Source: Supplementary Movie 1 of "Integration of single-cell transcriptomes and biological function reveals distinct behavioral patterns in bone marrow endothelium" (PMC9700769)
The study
The authors use Tie2-CreERT2;Rosa26-tdTomato mice, in which tamoxifen switches on tdTomato in endothelial cells, to trace, profile and culture primary endothelial cells, mainly from bone marrow. They ask whether these cells can be kept outside the animal in culture together with the other bone marrow cells.

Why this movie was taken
It follows living endothelial cells in the first, unpassaged whole bone marrow culture (P0), grown in endothelial growth medium (EGM-2) in a 3.5 cm dish at 37 °C and 5% CO2. Red is tdTomato, marking endothelial cells; the other cells in the dish (haematopoietic cells/macrophages and mesenchymal cells) are unlabelled and not visible here. Single panel: stitched image tiles, each a maximum-intensity projection of a z-stack, on an inverted microscope. Images were taken every 45 min from day 5 to day 13 of culture. No clock or scale bar is seen in the first and last frames; the file contains many repeated frames.

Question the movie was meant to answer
How do the labelled endothelial cells move, multiply and arrange themselves during this period of culture?

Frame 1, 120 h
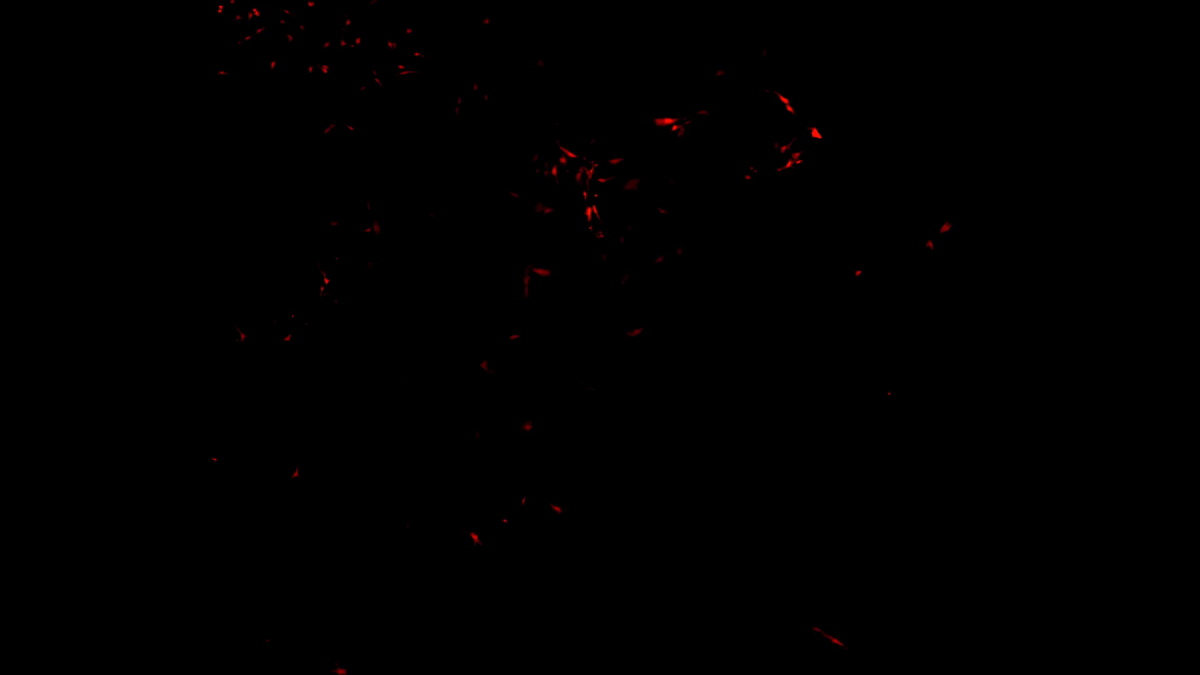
Bone marrow endothelial cells normally line arterioles and sinusoids, joined edge to edge by VE-cadherin junctions and kept alive by flow, VEGF and neighbouring stromal and haematopoietic cells. Plating whole marrow breaks up those vessels and removes flow, but keeps the neighbours: unlabelled macrophages and mesenchymal cells share this dish, probably covering much of the apparently empty space and supplying matrix and growth factors, alongside the VEGF and FGF in EGM-2. Because Cre recombination is permanent, tdTomato passes to all descendants, so the labelled population can be followed as it moves, divides or dies; the label reports Tie2-Cre history, however, and Tie2-Cre lines can also mark some haematopoietic cells.

At day 5 the endothelial cells are sparse and mostly separate. Many are compact or short spindles, a few are stretched out or carry short processes, which suggests they have attached and begun to polarise. They are unevenly spread: one loose group of single cells, a tighter cluster with cells lined up in a short chain, and a few small groups elsewhere. Such clusters could be surviving vessel fragments, clones of early founders, or cells that migrated together; one frame cannot tell. No continuous sheet or connected network exists yet, so the coming days will test whether these islands expand, scatter or join.

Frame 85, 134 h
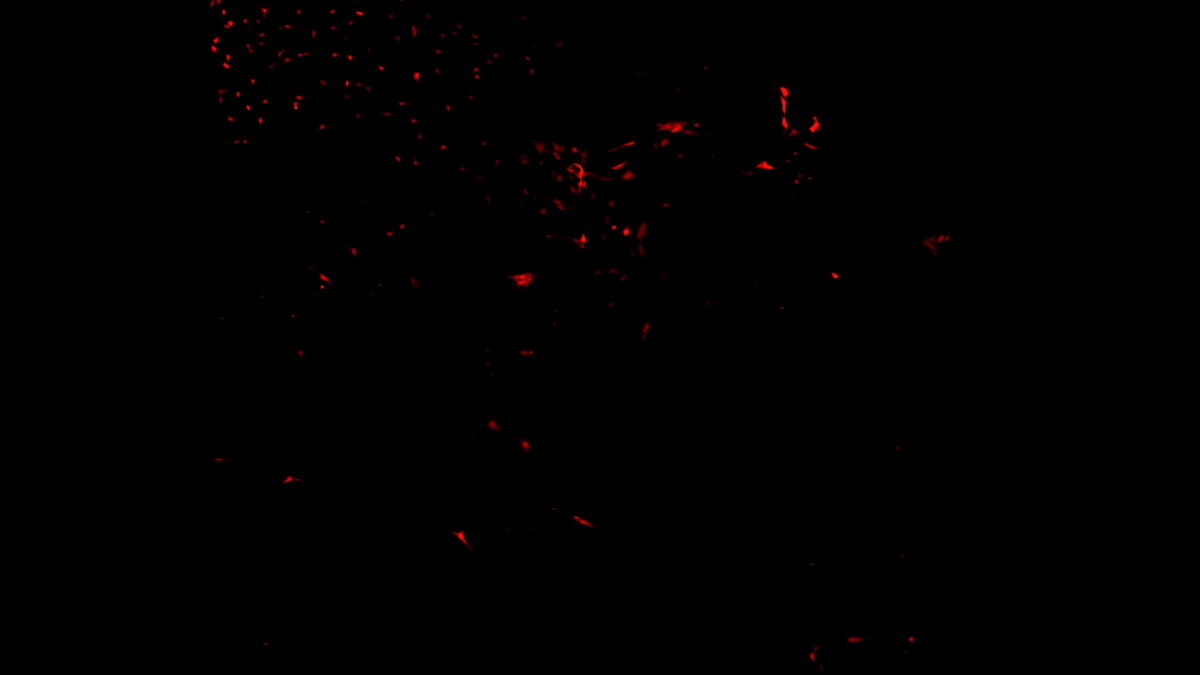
The endothelial population is growing and moving, but it has not yet built a stable network. The loose group near the edge of the field has more than doubled in number and spread inward while other clusters held their positions, so this is not field drift. Division could account for most of it: cells become nearly twice as numerous within the group's original footprint as well as appearing beyond it, and in another culture from the same study a colony grown from one cell nearly triples in a day. Some cells may still have crawled in from outside the field. These cells stay small and separate, so they may be a distinct endothelial subtype; Tie2-lineage haematopoietic cells remain an alternative for some.

The central cluster loosens and its short chain rearranges, with cells spreading outward, as expected if contacts are being made and remodelled. In the neighbouring arc, cells stretch and line up nearly end to end around 127–132 h, but gaps reopen by 134 h, so these contacts look provisional. One lone spindle shortens and is replaced by two nearby cells by 125–127 h, probably a division. Other isolated cells mostly change shape and move only locally, while one near the cluster flattens broadly, suggesting stronger adhesion.

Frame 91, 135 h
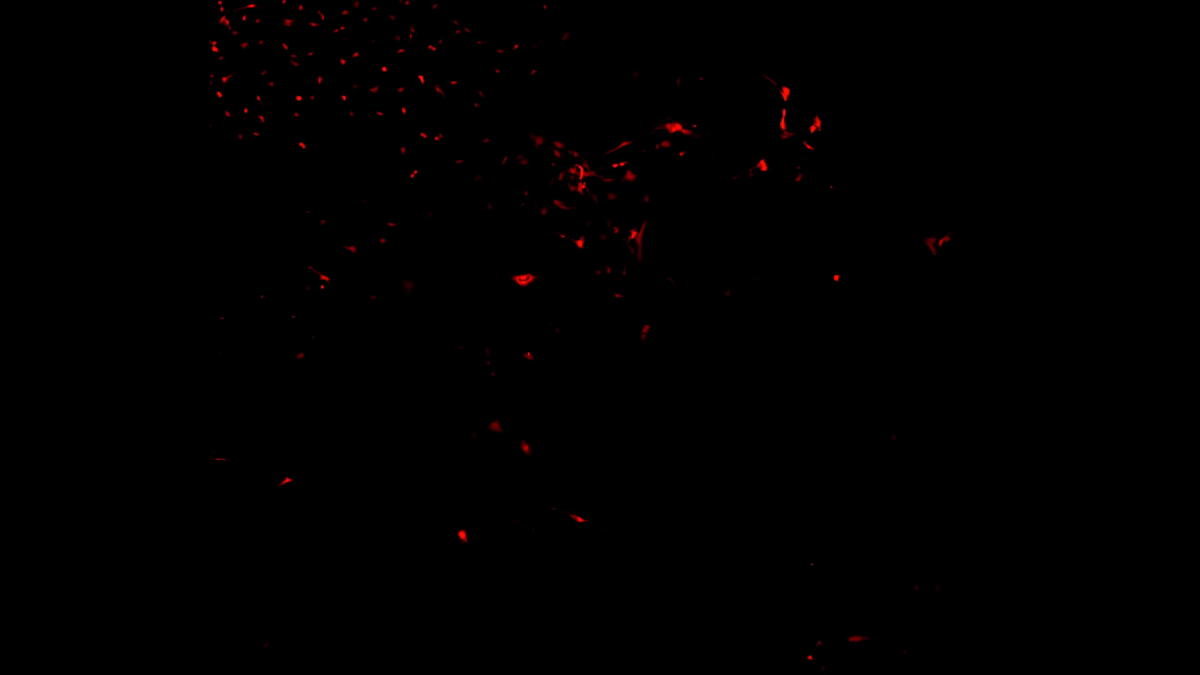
Endothelial cells are dividing, rounding and re-spreading within about an hour, with no net gain in connection. Beside the central cluster, one spindle is replaced in place by two compact bright bodies side by side, most likely daughters just after cytokinesis; this is stronger evidence for local proliferation than the earlier change in cell number. Two rounded cells at the cluster's lower edge become irregular or stretched, as if rebuilding adhesions. Conversely, an isolated cell lower in the field withdraws its long tail and becomes compact, through either rear retraction or rounding before mitosis.

In the arc, one continuous strand now shows a gap between two bodies, and the upper cell sends out a thin process. Junctions or overlaps there probably remain weak. The cluster's curved core persists, perhaps anchored by matrix or unlabelled neighbours, while small cells of the loose group shift more, consistent with a more motile state or a different Tie2-lineage identity.

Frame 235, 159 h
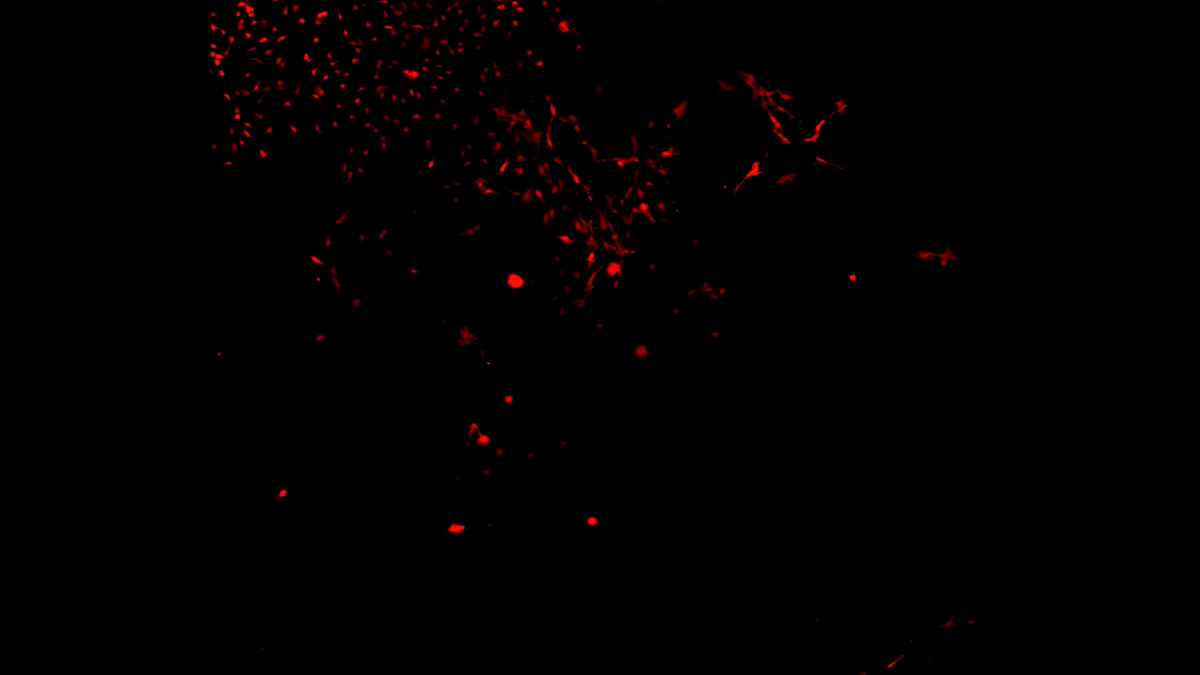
The endothelial cells are now both multiplying and assembling, with separate islands beginning to form cords. The central cluster has roughly doubled and extended downward and toward the loose group, narrowing the gap between them. Division probably drives much of this steady gain, alongside migration. From about 151 h its cells lengthen and align, and by 159 h they form short branching chains. The arc gains cells and links into a branched strand that lasts from about 151 h, though gaps remain. Longer-lived contacts suggest stabilising VE-cadherin junctions, probably with VEGF and matrix guidance; the movie shows neither junctions nor lumens.

Isolated cells fare differently. A lone spindle well away from the cluster rounds up by about 147 h and stays round for 12 h, far too long for normal mitosis. The broad cell beside the cluster keeps a short tail until about 151 h and is round by 155 h, and other scattered cells below also become compact. They are probably losing spread adhesion or pausing, perhaps for want of neighbours; none fragments, so death is not shown. The cluster's curved core dispersed by about 143 h, so my suggestion that it was anchored was wrong.

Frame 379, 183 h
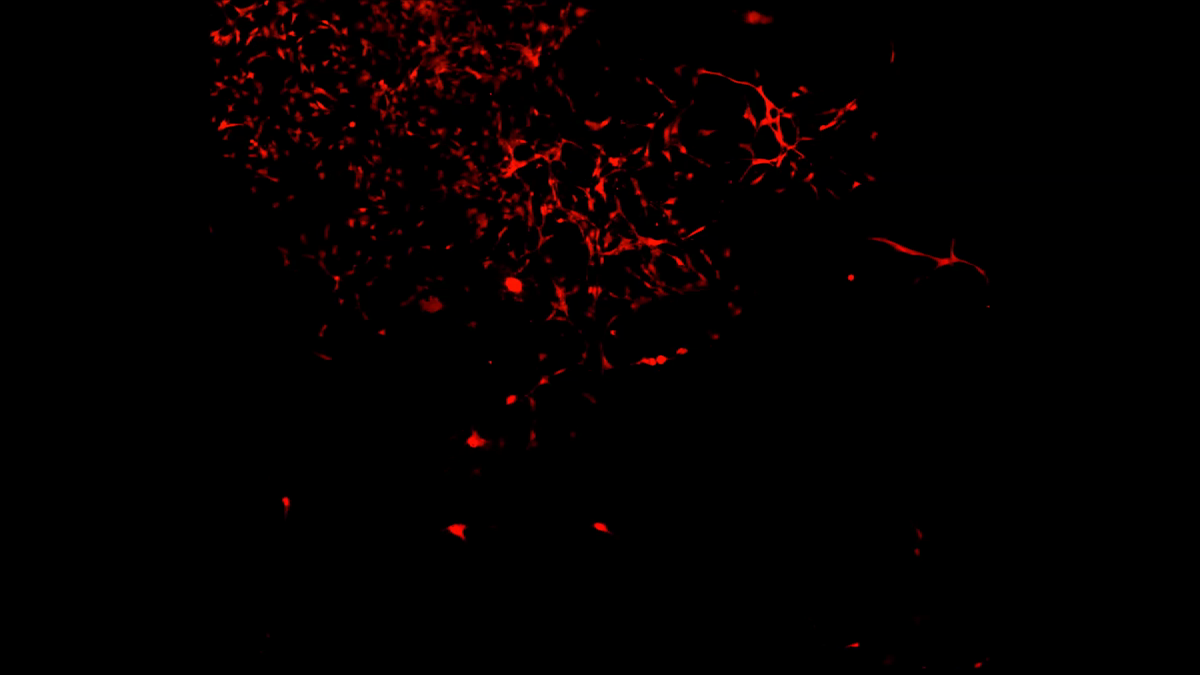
The endothelial islands are now meeting and remodelling their cords into a branching mesh. The central cluster grows denser, spreads outward and closes its gap with the loose group, probably through both division and migration, although most loose-group cells stay short and separate rather than joining cords. Two long parallel cords at 171 h give way by 175 h to a branched strand whose side arm persists to 183 h, and more cross-links then enclose cell-free spaces. Cells seem to keep testing contacts and retain some, much as in vasculogenic cord assembly elsewhere; lumens remain unproven.

The arc matures further: its strand thickens, closes small loops by 175–179 h and extends a long process toward the cluster. A distant cell or small group stretches into a long strand without labelled neighbours, so matrix or unlabelled stroma probably guides elongation.

The rounded cells prove viable: the lone spindle elongates again at about 174–175 h after roughly a day, while the large round cell beside the cluster broadens without fragmenting. The dish was probably handled near 167 h, when the whole field briefly shifts and brightens, so fresh medium may have helped; the movie cannot test that.

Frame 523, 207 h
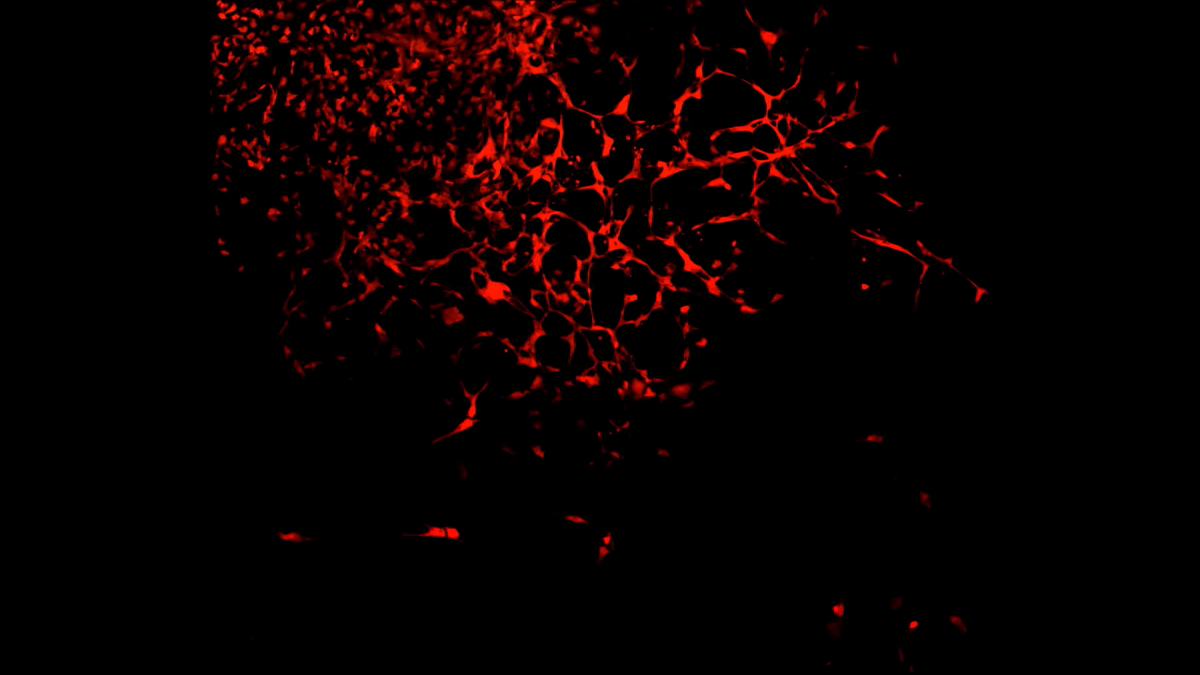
The endothelial cells have now joined the central cluster and the arc into one polygonal network. Contacts bridge the two from about 187–191 h, two long cords converge at the cluster's lower edge by 195 h, and from 203 h much of this layout opens into rounded, cord-bounded meshes. One cord persists but thins, so the network still remodels, probably as cells pull on matrix and neighbours and keep only junctions that hold. Unlabelled cells may fill the meshes. Small bright fragments inside some from about 199 h could be dying cells or shed processes.

The large round cell beside the cluster sends out processes from about 186–191 h and joins the mesh. Isolated cells that had been compact also recover and probably divide: the former lone spindle is replaced by two by 191 h, and another is a touching pair at 207 h, probably daughters. A long pause in spreading therefore did not end their capacity to multiply.

The loose group grows denser, but most of its cells stay short and separate even beside the cords, perhaps because they are a different endothelial subtype, are crowded or receive different local support.

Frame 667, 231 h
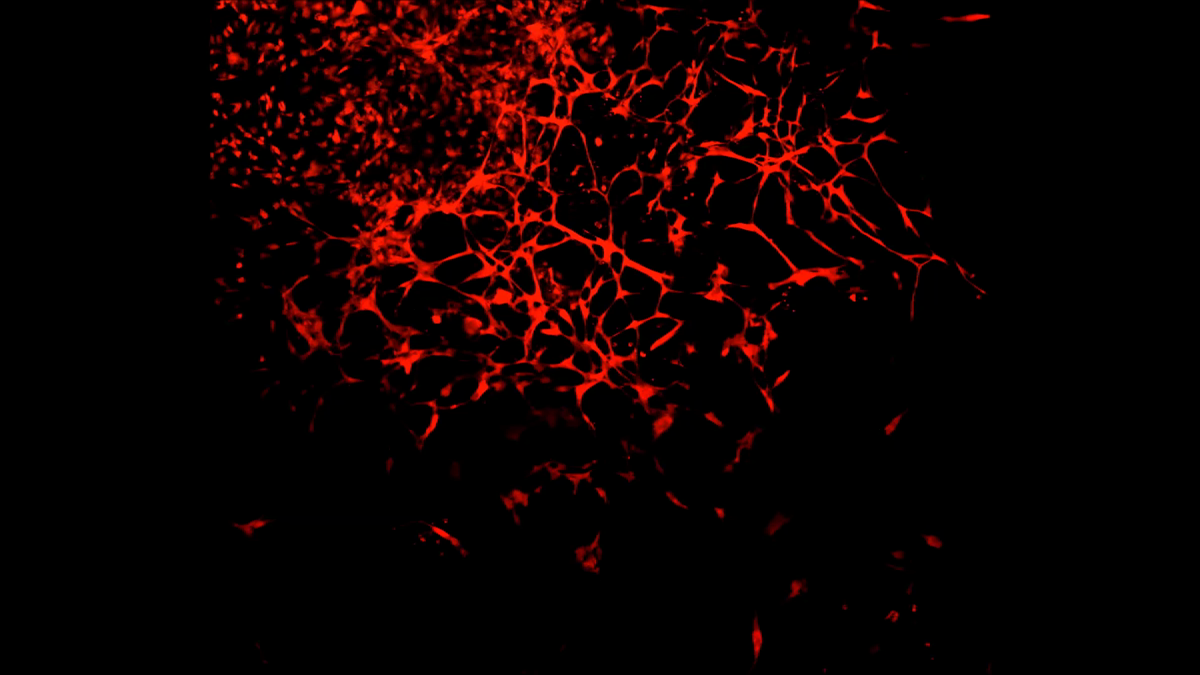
The endothelial cells are consolidating a provisional mesh into stronger, longer-lived cords while extending it into new ground. Until about 215 h they still trade contacts: the large loop at the network's lower edge breaks open. From 219 h cords lengthen, thicken and straighten, and many junctions persist to 231 h, suggesting sustained pulling between well-anchored nodes, probably with cells sliding together or being added along cords. Lumens remain unproven.

New rounded meshes form along the loose group's border and one widens from 223 h, so border cells are probably recruited into cords or displaced by them. The group's interior stays short and separate, keeping its identity open.

The central mesh and arc each strengthen, but the main cord bridging them breaks by about 219 h, so their first union is temporary. Among isolated cells, one member of the touching pair breaks abruptly into a row of bright blebs between 208 and 209 h, while the other stays compact and then elongates by 219–223 h. This is strong visible evidence of a cell dying, probably by apoptosis, which was not tested. New cells appear below the network, through migration, division or both.

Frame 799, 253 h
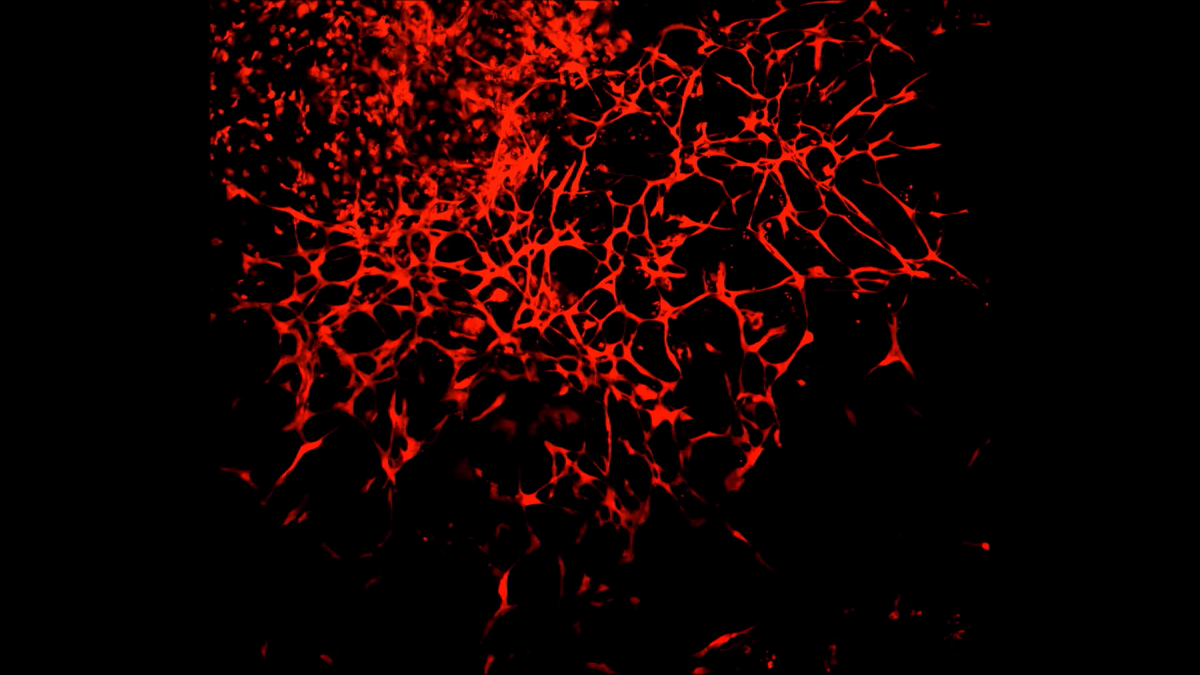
The endothelial cells are expanding the network outward while reconnecting its separate parts. Along the lower front, cells elongate outward from about 235 h, and by 249–253 h they and formerly isolated cells below have linked into small branched meshes. Incorporation of scattered cells therefore contributes alongside migration and probably division. Between the central mesh and the arc, separate clumps stretch and join from about 238 h, rebuilding connections by 242–246 h along both an upper route and a new lower one, which last to 253 h. Having two routes should make the union less dependent on any single cord.

The older mesh keeps turning over: its stout straight cord is reshaped around rounded spaces from 238 h. On the opposite flank, cells subdivide open ground into smaller polygons. At the loose group's border, cells align and pack into a dense bundle from about 242 h, while neighbouring cords break into short parallel stumps by 253 h, probably from local traction exceeding adhesion. The group's interior still resists cord assembly, so its identity remains open.

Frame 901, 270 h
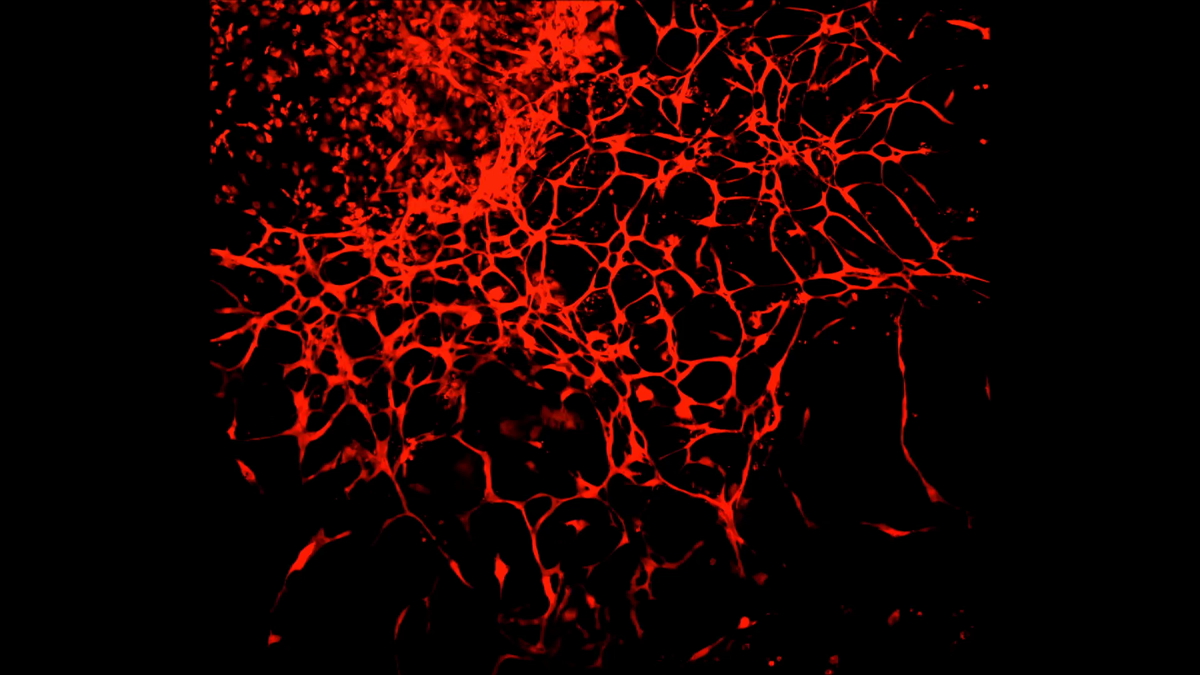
The endothelial cells are turning a patchwork of meshes into a more continuous network while its outer front opens into large loops. At the loose group's border, the broken stumps reconnect by about 262 h into branching cords that persist to 270 h, so that break was a temporary exchange of contacts. The dense bundle beside them compacts and spreads along the border, where cords converge on it, suggesting that cells are pulled or recruited into a strong traction node. The rebuilt bridge to the arc also lasts, now with several closed polygons.

At the lower front, small meshes give way from about 264 h to long cords around wide spaces, as if weak links break while taut ones survive. Below the arc, a three-pronged cell becomes a very long strand by 267 h, probably by elongation plus addition of neighbours. Small fragments gather inside some meshes, probably shed processes or dying cells, so growth coexists with loss. A few long cells cross the loose group, but most of its interior remains unassembled.

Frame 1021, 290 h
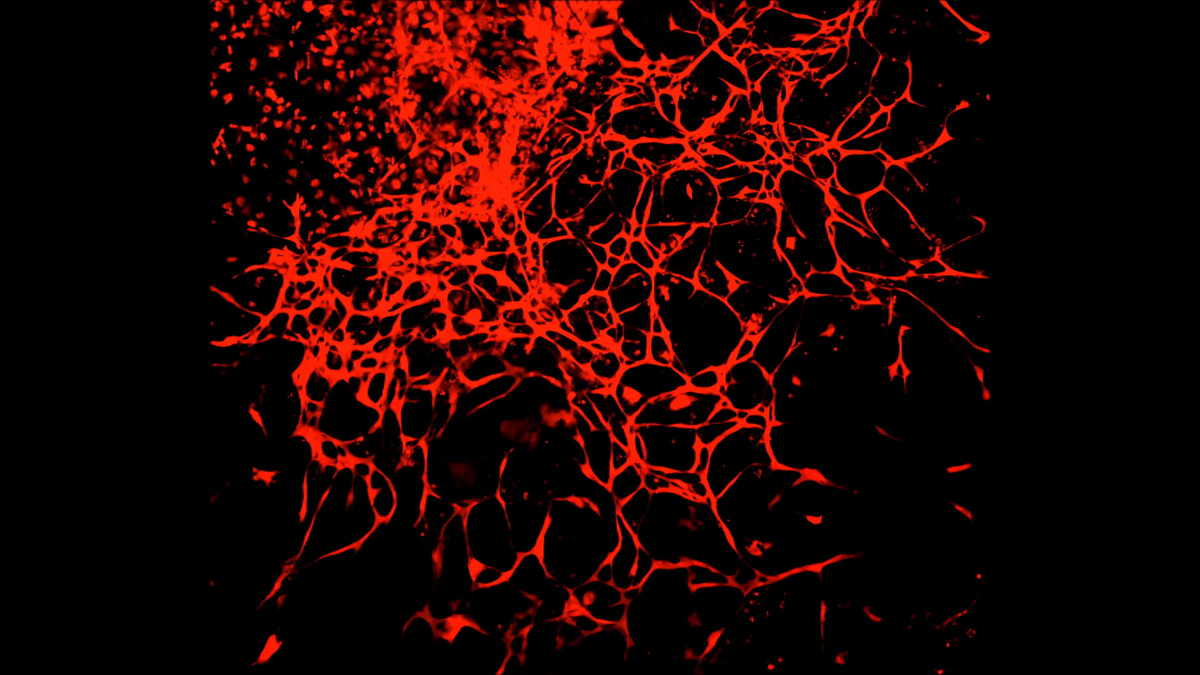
The endothelial cells are packing the older network more densely while the outer front keeps exchanging links. Beside the loose group's border, cords thicken and polygons become smaller and more numerous, most clearly from about 280 h. Division probably adds cells, while traction draws them together: outlying cords pull inward and the border bundle gathers into a compact node. On the arc side, cords instead converge on star-shaped nodes between wider meshes, suggesting that local cell supply and tension set mesh size.

The large central space loses its lower boundary by about 277 h, but cells later form curved cords along its upper edge. Something unlabelled may limit entry there. At the front, cords break around 277–280 h, then neighbouring cells rebuild loops and a long outward branch by 287–290 h.

The long strand below the arc separates by 280 h and leaves a short branched cell, so its elongation did not produce a lasting link. The loose group's interior remains mostly compact, unassembled cells.

